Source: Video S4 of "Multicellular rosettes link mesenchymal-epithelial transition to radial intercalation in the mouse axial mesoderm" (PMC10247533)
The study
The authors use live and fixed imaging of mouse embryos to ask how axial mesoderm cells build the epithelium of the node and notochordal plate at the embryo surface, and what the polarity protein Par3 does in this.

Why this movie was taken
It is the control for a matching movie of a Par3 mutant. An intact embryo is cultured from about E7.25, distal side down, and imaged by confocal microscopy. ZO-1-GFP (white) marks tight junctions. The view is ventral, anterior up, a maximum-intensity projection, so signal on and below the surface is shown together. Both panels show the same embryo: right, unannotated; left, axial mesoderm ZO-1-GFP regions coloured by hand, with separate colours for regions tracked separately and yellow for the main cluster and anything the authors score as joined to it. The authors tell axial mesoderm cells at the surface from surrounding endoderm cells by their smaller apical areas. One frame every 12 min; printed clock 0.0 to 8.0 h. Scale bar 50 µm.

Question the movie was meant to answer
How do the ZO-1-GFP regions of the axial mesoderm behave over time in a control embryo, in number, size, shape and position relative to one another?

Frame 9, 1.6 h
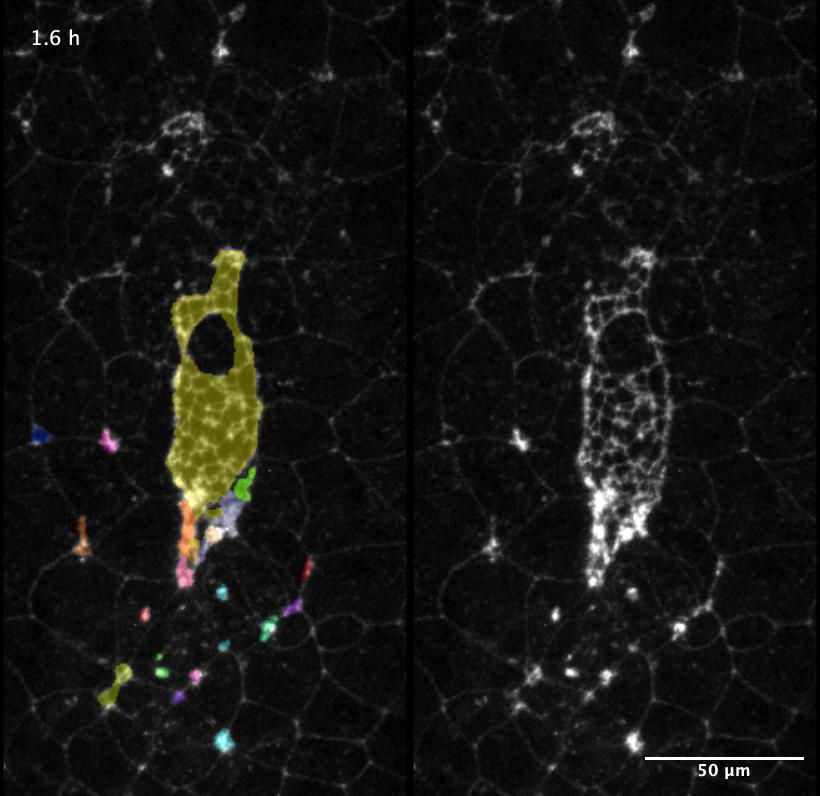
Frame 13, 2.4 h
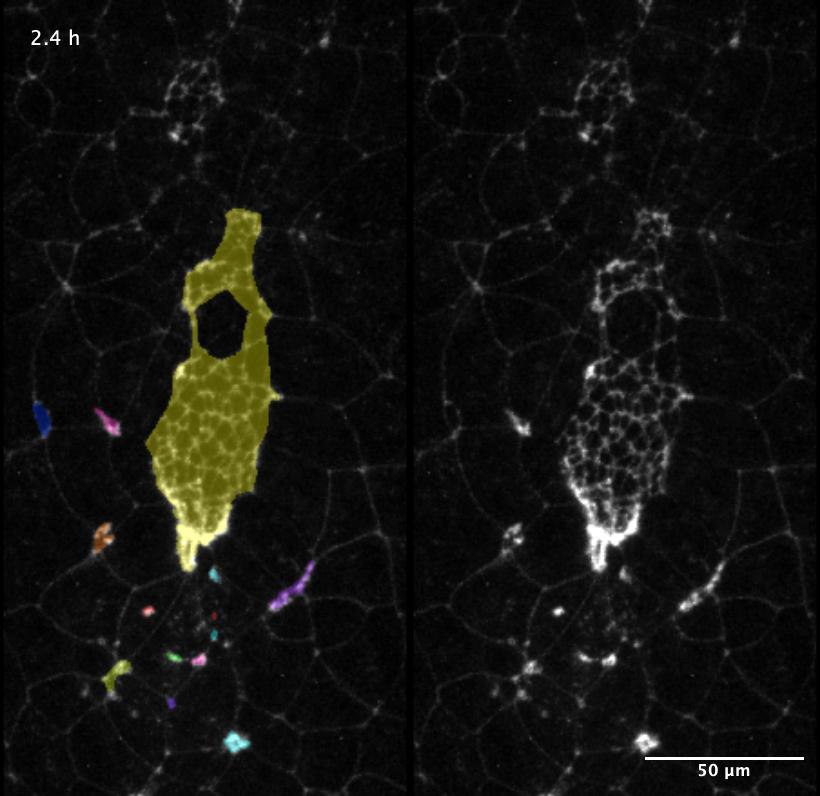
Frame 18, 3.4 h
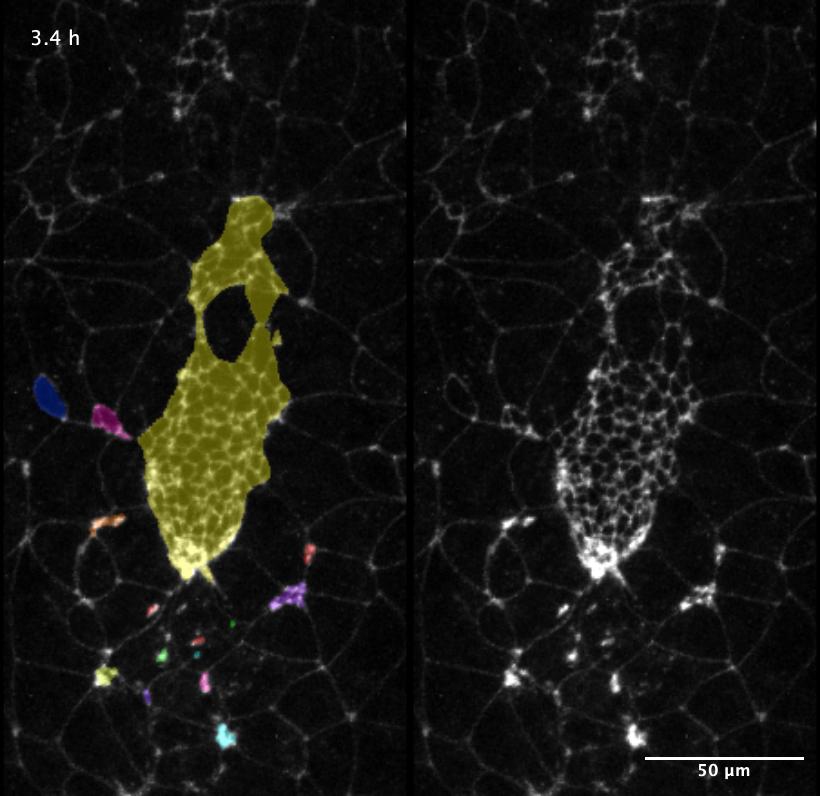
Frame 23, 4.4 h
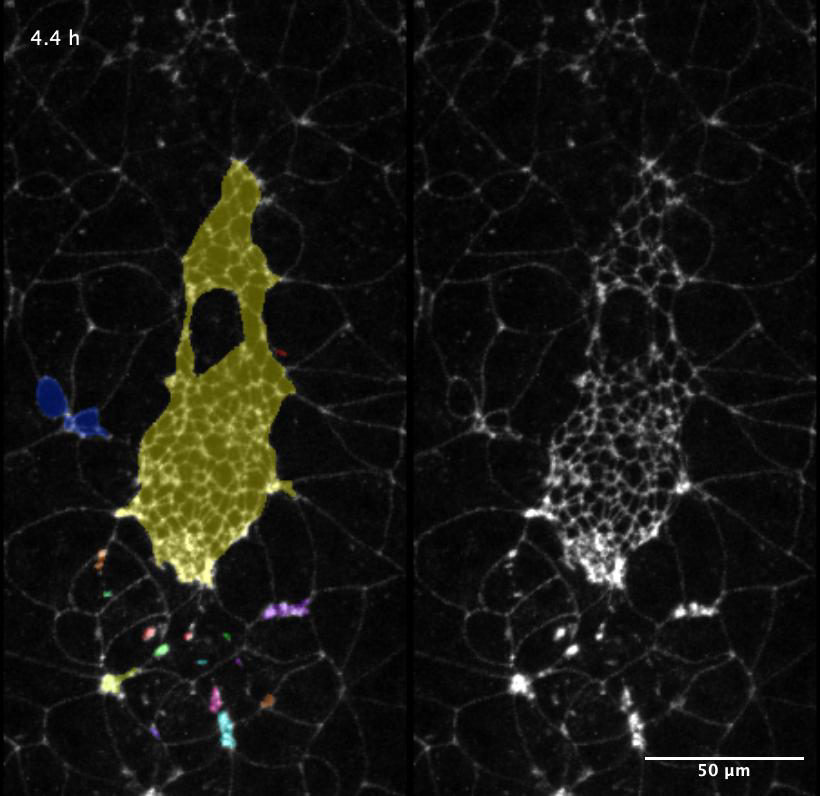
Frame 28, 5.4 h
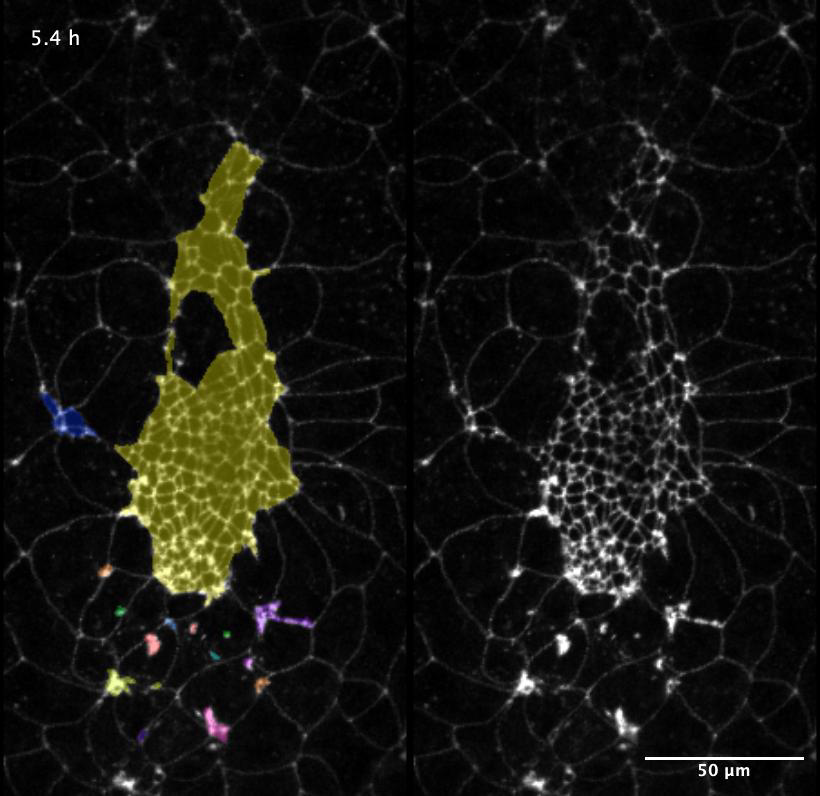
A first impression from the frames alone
A surface cell is encircled by axial mesoderm, stretched and enlarged, then released as one side of the rim thins and opens. Frames show a low-ZO-1 compartment ringed by scored axial mesoderm from about 1.4 h. It grows from about 200 to 370 µm² by 5.2 h, while the rim on one side thins to a strand, partly recovers as a small tapered compartment, then opens by 6.2-6.4 h. The simple expectation is that trapped endoderm is squeezed or extruded. Here the cell enlarges and regains contact with outside endoderm through rim opening. Inference: endoderm may leave the midline partly by junction remodelling, with arm stretching breaking the weakest bridge. Endoderm outlines fade at 6.4 h, but the rim stays open after they return, so true opening is likely.

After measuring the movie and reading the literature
Endoderm-like cell almost ringed, then freed one side
In one cultured mouse embryo, one large surface cell almost ringed by the forming notochordal tissue became longer and larger over about four hours, and then the thin bridge of tissue on one side of it parted.

Axial mesoderm of the mouse reaches the embryo surface as separate clusters that fuse into the node and notochordal plate. In Movie S4, where an anterior arm joins the main body, one large compartment without internal junctions becomes almost ringed. It is probably a surface endoderm cell, judged by size alone.

Three tests the first reading needs could not be made here: a lineage label, depth, and tension. A fourth, whether ordinary endoderm enlarges equally, failed on segmentation.

What is seen, in one cell: the annotated hole grows from 235 µm² at 1.4 h to 391 at 4.8 h and 419 at 5.2 h, mainly by lengthening from 20 to about 30 µm. The left bridge parts between 6.0 and 6.2 h. Before that, raw ZO-1 spans the place where the authors' colouring is interrupted in 4 of 4 frames; afterwards the gap is dark in 9 of 10 frames, the tenth being a script mispairing. The gap reaches 12.6 µm at 7.2 h and narrows to 7.9 µm by 8.0 h. A thin junction runs from the body prong beside the arm. Fading at 6.0-6.4 h is mainly on the other side and does not explain this.

What goes against the reading: the ring was probably not sealed throughout. On the right outer edge the best continuous path reads 10-14 in 9 of 9 frames from 2.4 to 4.0 h, barely above controls of 5-9 and well below the left rim at 24-38. Nor does the left bridge thin steadily to breakage: its median width fell from 4.3 to 1.9 µm by 2.4 h and then stayed at 1.6-3.0 µm, while dimming partly followed the whole tissue. 'Encircled, then released' should read 'almost ringed, then open on one side'.

The simplest account is passive: the bay stretches with an elongating sheet and a one-cell bridge exchanges neighbours. A depth effect is possible, since endoderm arches over rosettes.

It does not repeat: none of four other movies shows the sequence, and the second enclosure in S4 was not seen to open by 8.0 h. Fixed islands persist at E7.75-E8.0, so opening is not shown to be the usual end.

The paper pictures this hole in Fig. 5F without discussing it in the passages read, and already reports endoderm displacement by emerging rosettes. What remains new is one cell's time course. I rate it a modest single instance of epithelial neighbour exchange.

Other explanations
1. Ring never sealed, closed by hand colouring (about 45%; compatible with the main account). For: right outer edge nearly at background in 9 of 9 frames at 2.4-4.0 h. Against: slightly above controls in all 9, and clear before and after. If true, 'trapped' and 'released' are wrong words.
2. Depth effect: part of the rim under a continuous endoderm cell (about 20%). For: maximum projection; much axial ZO-1 is below the surface at E7.25 (Fig. 2); endoderm arches over rosettes (Fig. 3, S2); no junction is seen between arm tip and new line after opening. Against: a crisp polygonal network by 5-6 h.
3. Gap or axial mesoderm cell (about 12%). For: S1 and Fig. 3M show gaps in labelled visceral endoderm. Against: too large for one axial cell, no internal network.
4. Fading, drift or splice (under 5%). Against: smooth frame differences, opening persists to 8.0 h.
5. Extrusion or active escape (about 5%). No shrinkage before opening.

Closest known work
PMC10247533 (source, opened) is the nearest: same embryo and coalescence, endoderm displaced and curved by emerging rosettes (16 of 17 tracked), hole and fixed islands pictured. Left as new: only the time course of this one cell and the parting of one bridge. PMC5450328 (opened at midline and node passages): endoderm reporter; definitive endoderm intercalates into visceral endoderm and the node lacks the reporter; no enclosed cell is followed. PMC4154294 and PMC4617976 (not opened, abstracts only): genetics of node and midline shape. Six searches found no direct precedent, but they cover only titles and abstracts of open papers.

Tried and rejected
Watershed tracking of the hole failed (lost at frame 23), so areas rest on the authors' hand mask. Field-wide endoderm segmentation gave medians of 162-207 µm² (146 at 7.0 h) with no clear trend, but over-split cells; not a valid control. Hole-finding on S3 was blind; with a corrected threshold it gave one brief 85 µm² hole at the frame's edge in 1 of 41 frames, so S3 rests on viewing. My first draft put the rims slightly apart at 6.0 h and the opening from 5.4 h in the mask; a check showed raw signal still bridging until 6.0 h. Post-opening cell area could not be measured.

